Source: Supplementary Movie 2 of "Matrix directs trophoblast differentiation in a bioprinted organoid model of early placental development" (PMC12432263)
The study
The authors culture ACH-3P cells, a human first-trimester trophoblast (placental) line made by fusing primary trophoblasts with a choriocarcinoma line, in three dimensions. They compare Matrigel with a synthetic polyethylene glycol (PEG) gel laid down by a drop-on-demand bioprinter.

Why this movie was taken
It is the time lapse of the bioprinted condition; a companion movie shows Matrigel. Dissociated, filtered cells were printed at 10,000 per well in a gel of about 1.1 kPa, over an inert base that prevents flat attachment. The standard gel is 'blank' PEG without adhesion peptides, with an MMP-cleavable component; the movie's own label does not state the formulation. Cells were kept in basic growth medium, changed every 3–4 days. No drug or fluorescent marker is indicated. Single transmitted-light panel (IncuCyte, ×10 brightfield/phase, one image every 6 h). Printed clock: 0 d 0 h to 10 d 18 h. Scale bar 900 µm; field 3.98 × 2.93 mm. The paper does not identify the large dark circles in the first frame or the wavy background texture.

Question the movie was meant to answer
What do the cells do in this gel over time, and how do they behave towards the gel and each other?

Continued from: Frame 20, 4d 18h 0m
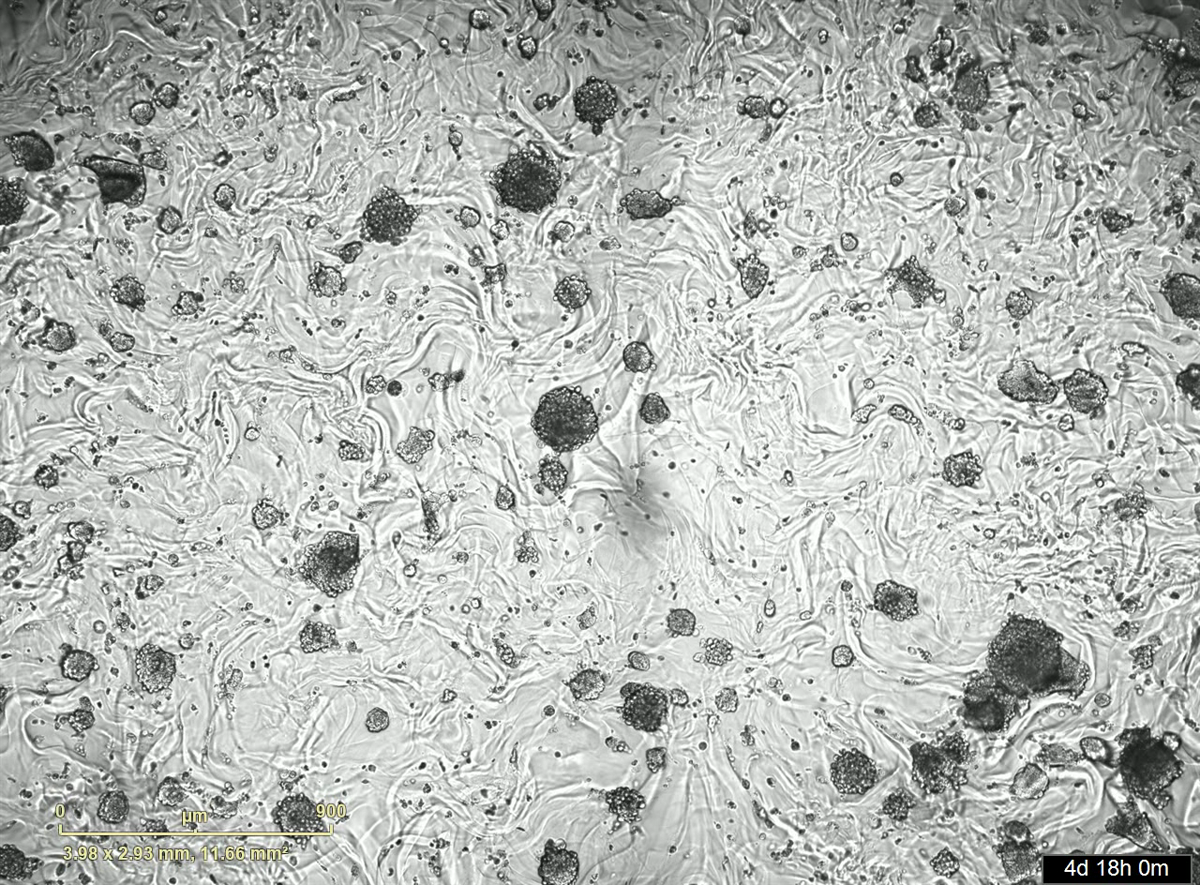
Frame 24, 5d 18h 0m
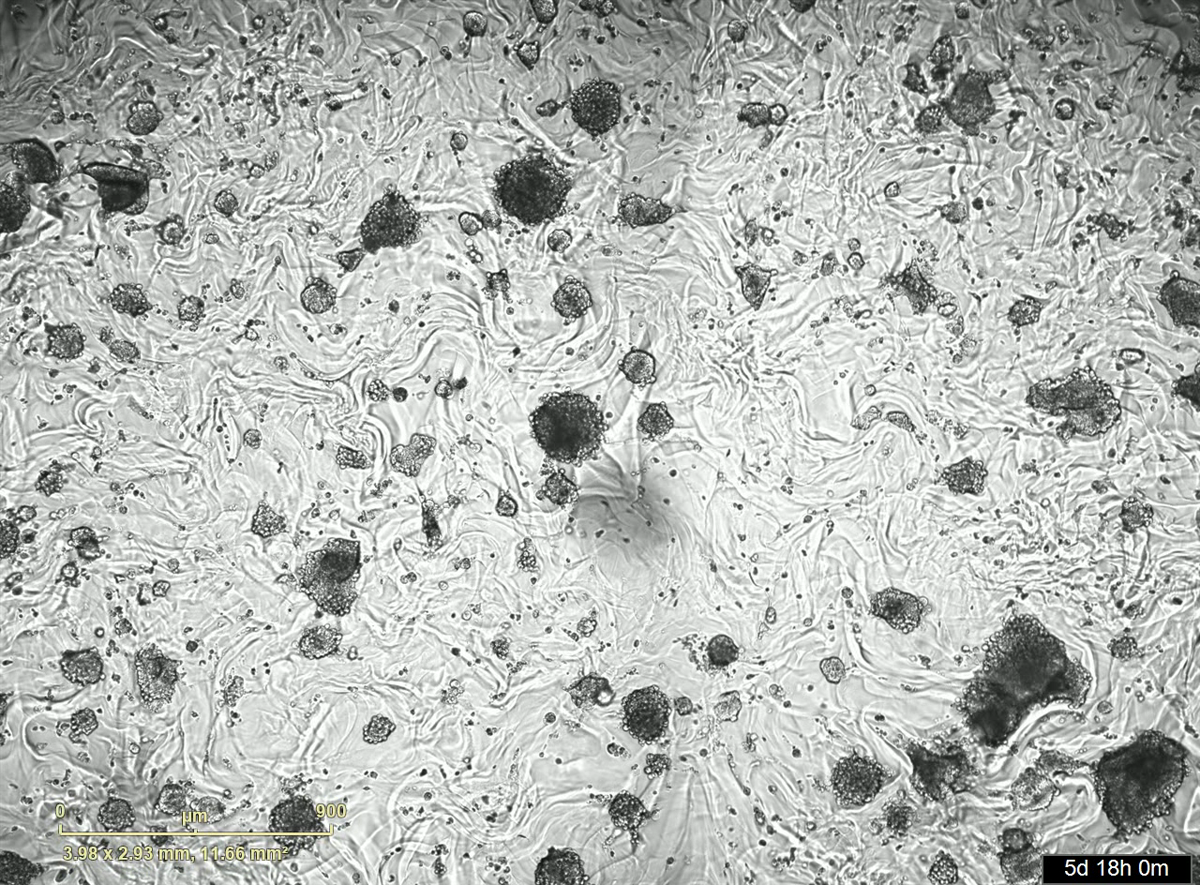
Coalescence now builds the largest bodies, while the isolated aggregates grow more slowly. At right centre, the touching pair loses its boundary within 6–12 h and shortens from about 355 to 310 µm, probably by junctional sealing and cell rearrangement; a small clump below is taken in too. The joint body has not rounded up. At lower right the lobed mass becomes more continuous, and its neighbour near the corner widens from about 200 to 300 µm, mostly between 5 d 6 h and 5 d 12 h, when a separate clump below it disappears. That jump is too abrupt for division and is mainly capture. The central aggregate, growing alone, reaches only about 240 µm.

Below centre, a round aggregate shifts about 120 µm within 6 h and comes to lie over a ragged clump. It stays a distinct, smooth sphere, and by the end loose cells lie scattered beside it, so this looks like overlap at different depths rather than a merger. Such easy movement suggests that some bodies are scarcely held by the gel and can roll or drift.

The central companion stays distinct despite near contact, so contact may not suffice, unless they lie at different depths. Rounded cells fringe several large aggregates, which could reflect division, shedding or loosening. No invasive strands appear.

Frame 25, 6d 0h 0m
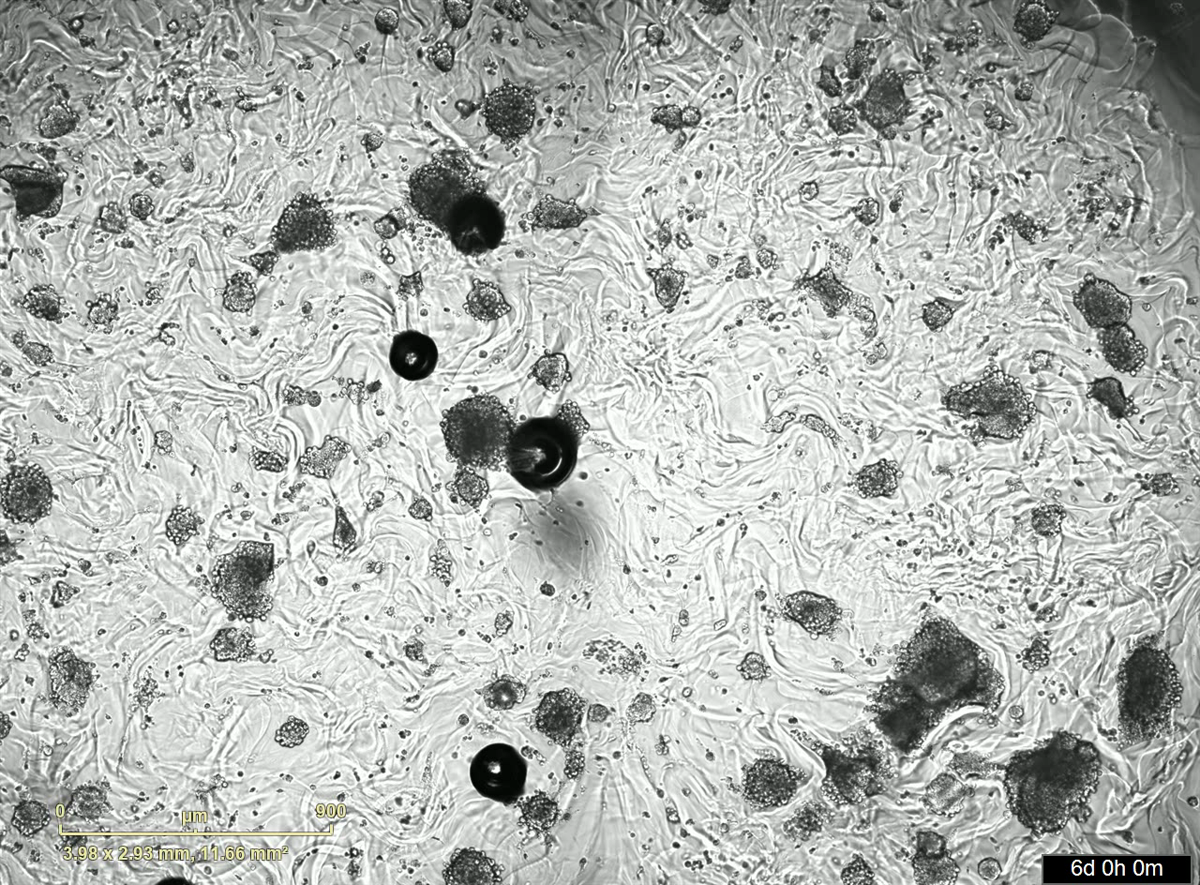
The aggregates probably undergo their second medium change here, about three days after the first, and it separates anchored bodies from loose ones. New dark spheres, likely gas bubbles, appear over both aggregates and empty gel, and the whole field shifts about 290 µm together, so aggregates entering at the right edge are not new.

Most organoids keep their mutual spacing, and the central, right-centre and lower-right bodies change little in width. Some do not stay. A round aggregate of roughly 180–200 µm at lower left is gone, while one of similar size now sits about 1.2 mm away at the left edge, over gel that had held only small cells. They may be the same body carried by flow, though identity cannot be proven. Below centre, the sphere that had lain over the ragged clump has also gone, exposing a granular patch of scattered cells about 180 µm long. Those cells, some already loose before, may be dying or have lost cohesion.

Small clumps that had smooth outlines now have cells bulging from the rim, and larger margins look looser. Because similar beading accompanied the first bubble episode, handling or fresh medium probably makes outer cells round up, through cooling, shear or altered contractility, though focus may exaggerate it. General paling is probably optical. Separated companions persist, and no invasive strands appear.

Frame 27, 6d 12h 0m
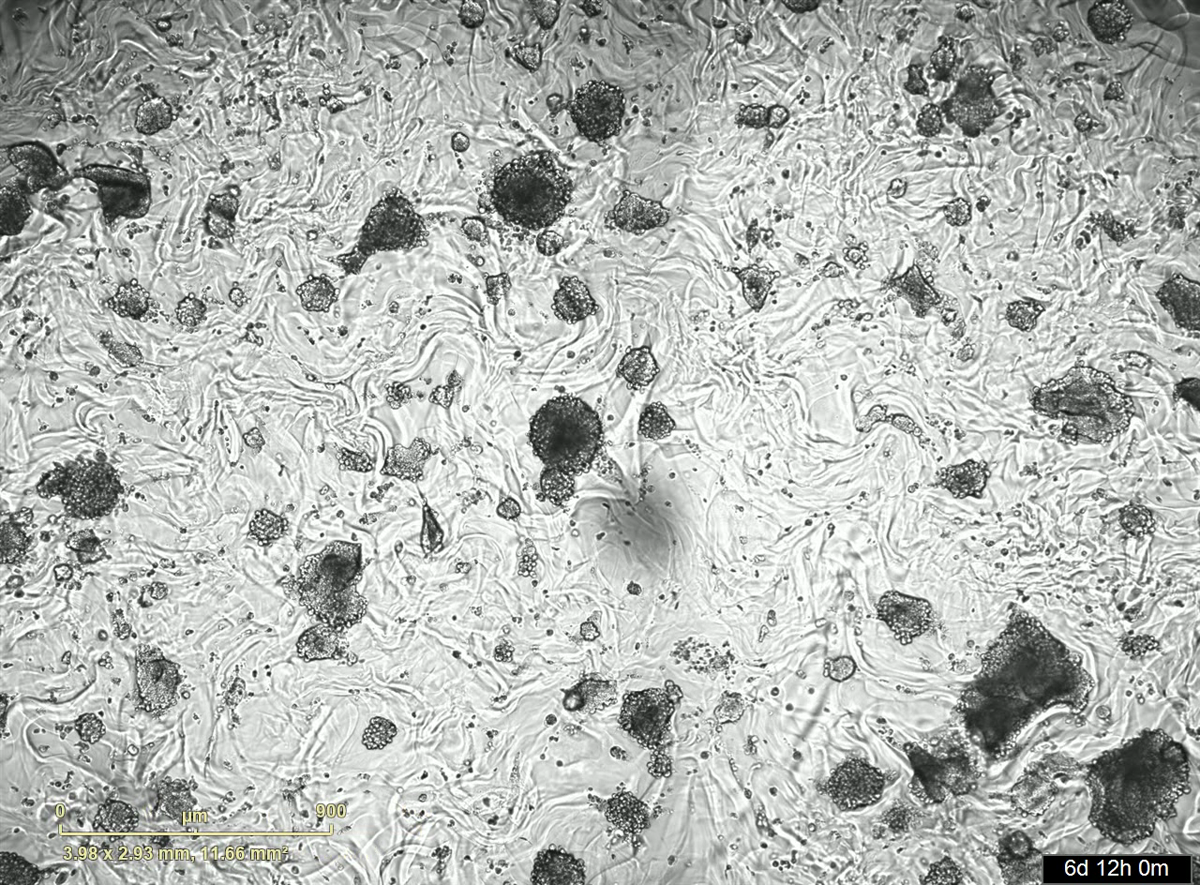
The aggregates return to joining after the probable medium change, mainly by drawing in small clumps at their edges. The large central aggregate now touches its lower companion across a waist, which makes separate depths less likely, while the companion on its other side stays apart. Above and left of centre, a compact aggregate becomes continuous with a clump that had lain just off its edge, giving it a tail. The lower-left body closes its gap with the clump beneath. At the left edge, the large body that arrived at the medium change drifts a few tens of micrometres farther and now abuts a ragged clump, together about 280 µm long. Junctions are probably forming, but none of these unions has rounded up, so tissue rearrangement lags behind contact.

Growth is modest: the upper-central aggregate, uncovered as the bubbles clear, is about 260 µm wide. Large aggregates look darker and sharper, partly through focus, yet bulging and loose cells persist at many margins, so handling alone may not explain them. Below centre, the exposed granular patch remains scattered, which favours death or lasting loss of cohesion. The field shifts about 290 µm as a whole, which is not migration. No clear invasive strands appear.

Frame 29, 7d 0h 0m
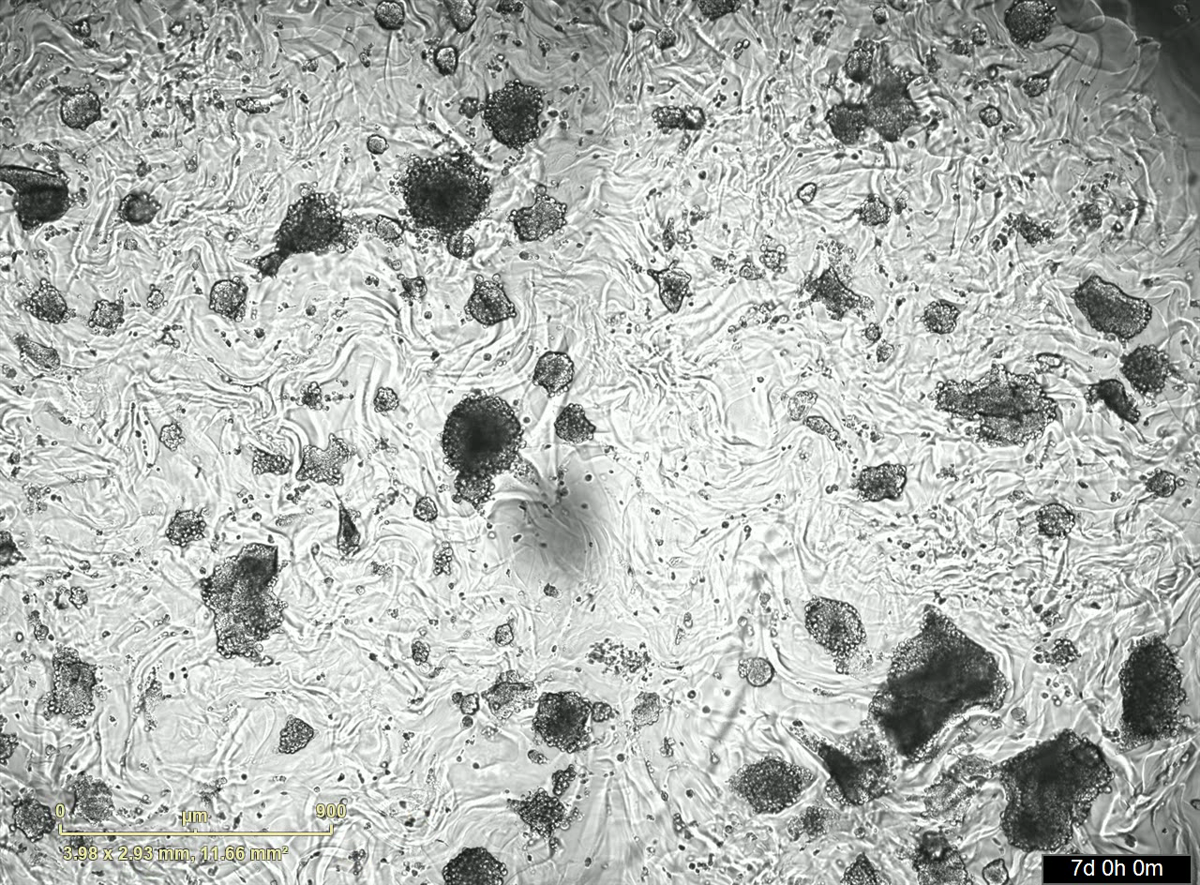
The aggregates now move from contact to consolidation, probably as junctions seal and cortical tension pulls in exposed edges. The change is fast in smaller bodies: at the left edge, the newcomer and the ragged clump it had met, about 280 µm long together, become a near-sphere about 215 µm across within 6 h, so a body carried in by the medium change can still bind and be remodelled. Angular clumps at upper left and left of centre round up in the same step. The lower-left body fills the gap to the clump beneath, and the upper-right group becomes more continuous.

Larger bodies lag. The lower-right mass stays angular, perhaps because gel confines it or rearranging so much tissue takes longer, and the upper-left tail persists. A neighbour above the mass moves roughly 40–50 µm toward it, by crawling, pulling or gel yielding.

Bonds also seem reversible: below centre, a clump hanging from one aggregate separates and joins the next.

Growth is modest, loose marginal cells persist and the granular patch has not recovered. No clear invasive strands appear, and the whole-field shift accounts for bodies entering at the right.

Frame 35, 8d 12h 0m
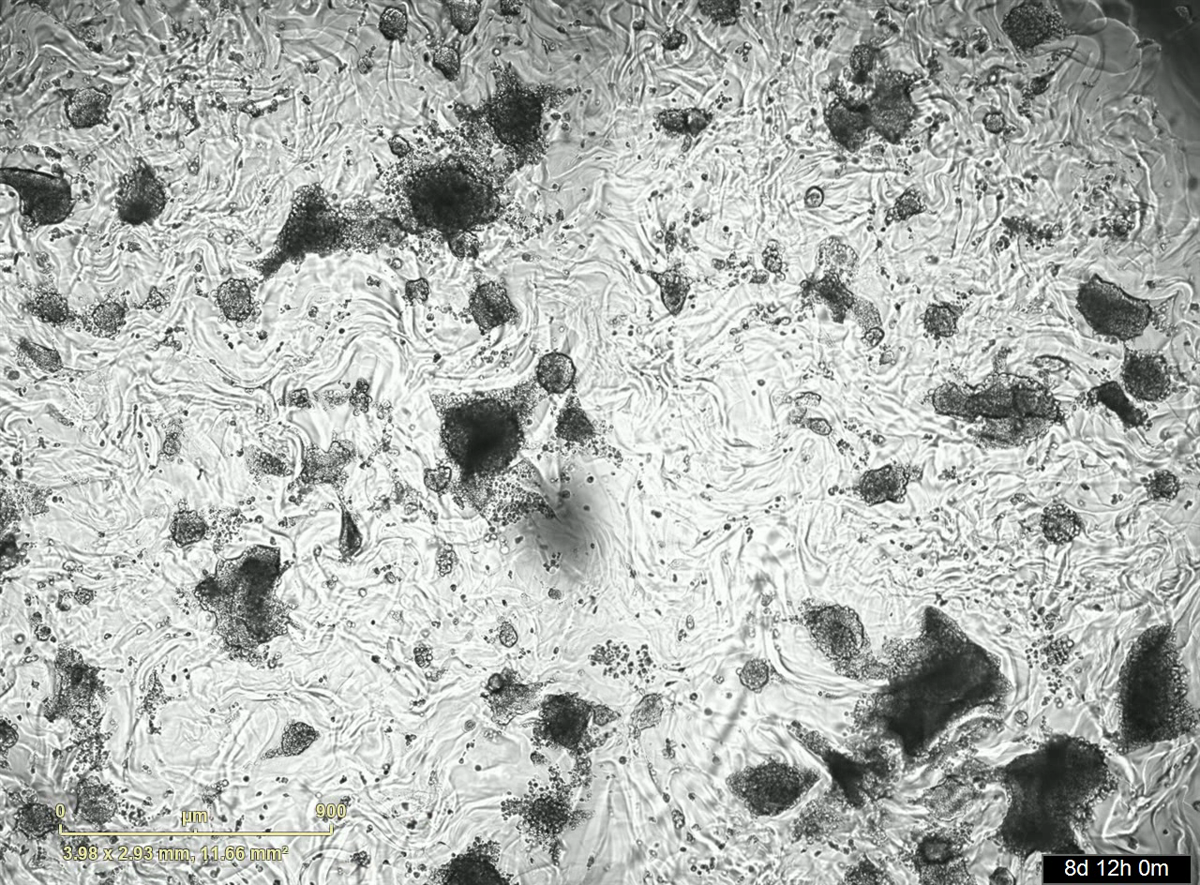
The larger aggregates now loosen outward as well as merging, spreading rounded cells around themselves while keeping dense cores. Near the upper centre, loose cells gradually fill the gap between the tailed body and the large sphere, then extend to the aggregate above, which itself grows blunt, pointed arms of rounded cells up to about 100 µm long. The central aggregate takes in its lower lobe by about 7 d 12 h, then becomes angular; a fan of loose cells spreads below it and a bridge reaches its upper companion at about 8 d. The lower-right mass blurs similarly. Division probably supplies cells, while weaker junctions and softened or cleaved gel may let them spread along its folds. They could be crawling or shed, living or dying, and no thin strands lead the way, so invasion is not established. Without new bubbles, recent handling is an unlikely trigger.

Loose bodies still travel: one about 150 µm wide emerges beside the left-edge aggregate, crosses about 150 µm between 8 d 0 h and 8 d 6 h and comes to lie over or against a smaller neighbour, by crawling or drift. The two then read as one teardrop, but overlap alone could explain that. Many small clumps barely change, so loosening is not uniform.

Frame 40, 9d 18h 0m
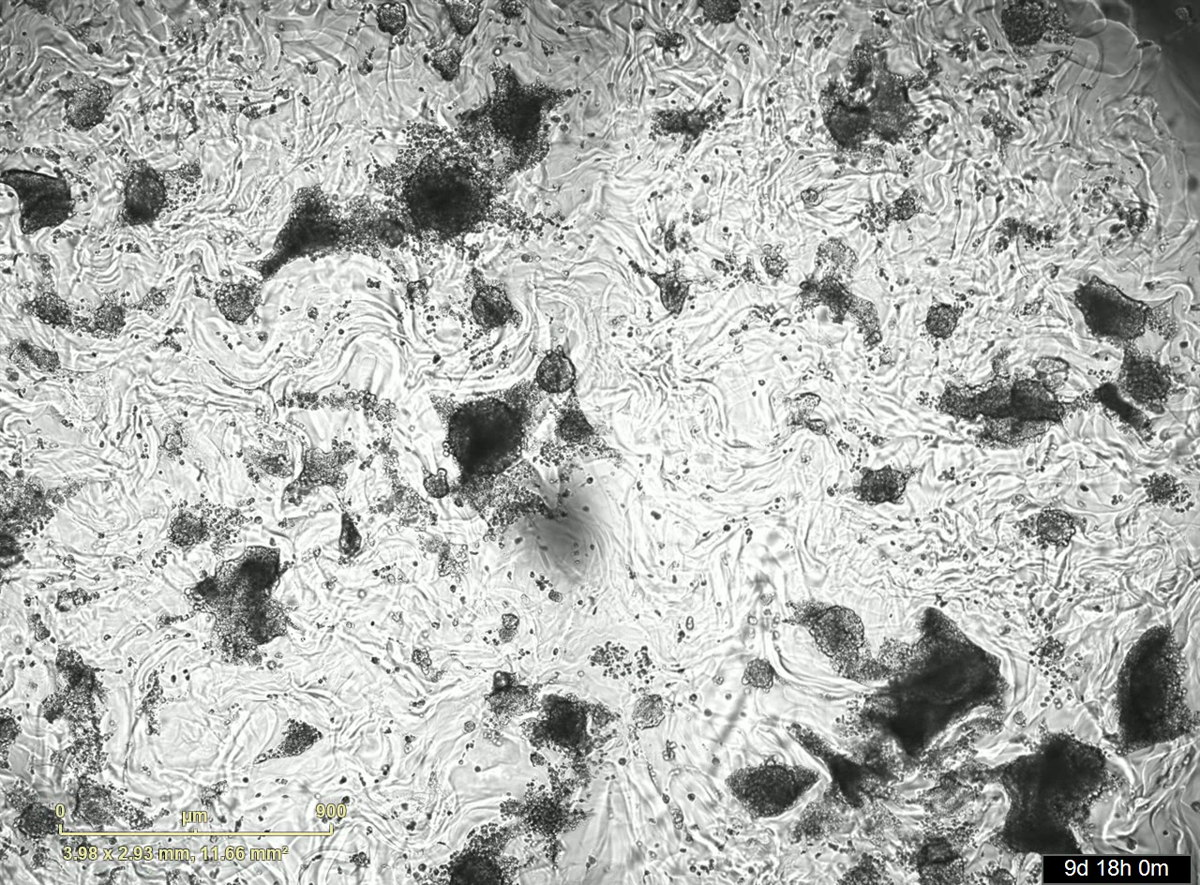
The aggregates now lose cells at their margins faster than they merge, and the loosening reaches many of the smaller bodies that had stayed tight. At upper left, a compact teardrop becomes granular within 6 h, and over the next day rounded cells collect on one side of it. Left of the central aggregate, a row of small clumps breaks into a string of cells along a gel fold, and another small aggregate gains a loose fringe. Because small bodies loosen too, a starved core in oversized tissue cannot be the whole cause. Weaker cadherin adhesion, gel softening or accumulated stress are possible. Cells following folds suggests they take easy paths, but rounded bodies without clear protrusions could be shed or dying rather than invading.

Large dense cores hold their place and widen only slightly, so division, if it continues, mostly feeds the skirts. Those skirts also bridge neighbours: the band of cells already joining the central aggregate to its upper companion thickens and darkens, yet that companion keeps its round outline. The blunt arms of the aggregate above the large sphere do not lengthen further. No bubbles accompany this, so handling is again an unlikely trigger.

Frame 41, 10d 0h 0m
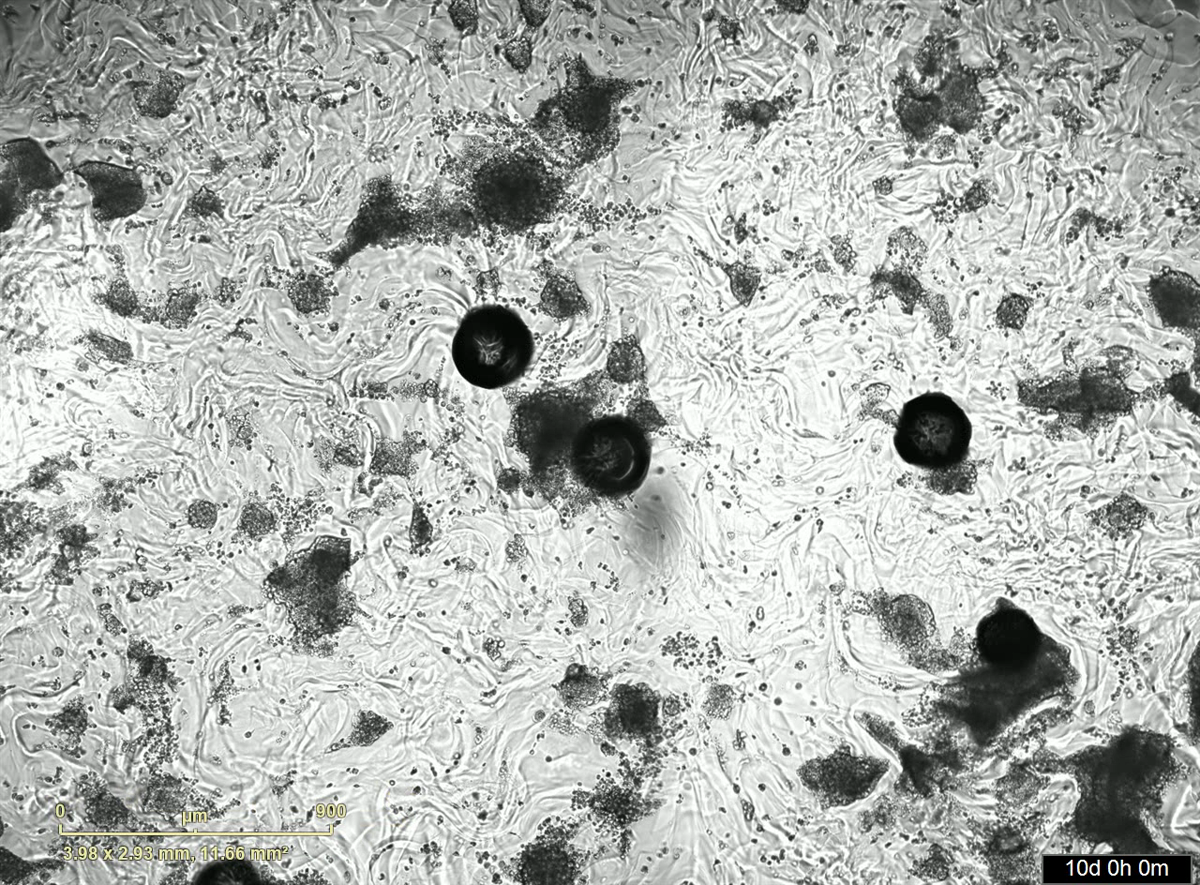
The aggregates probably meet their third medium change here, almost four days after the second. Five new dark spheres, likely gas bubbles up to about 270 µm wide, lie over cells and gel alike. The field moves about 240 µm as a unit, which is not migration.

The loose skirts largely survive, although a cloud of cells at the left edge thins. Cells bridging the upper-central bodies and an isolated patch of scattered cells near the bottom keep their arrangement, so most are probably held by gel or weak contacts rather than floating free, though this does not show they are alive.

Again, not every body is anchored. A round aggregate about 100 µm wide beside the lower-right mass is gone without an obvious residue, and one of the same size now sits far to the left, beside another aggregate, where there was none. Flow probably moved them, and they may be the same body. At upper left, most of the teardrop has gone, leaving a smaller, ragged aggregate where its resident neighbour had stood. The two had therefore probably lain together for nearly two days without binding firmly.

Large cores barely widen, their paling is probably optical, and no clear invasive strands appear.

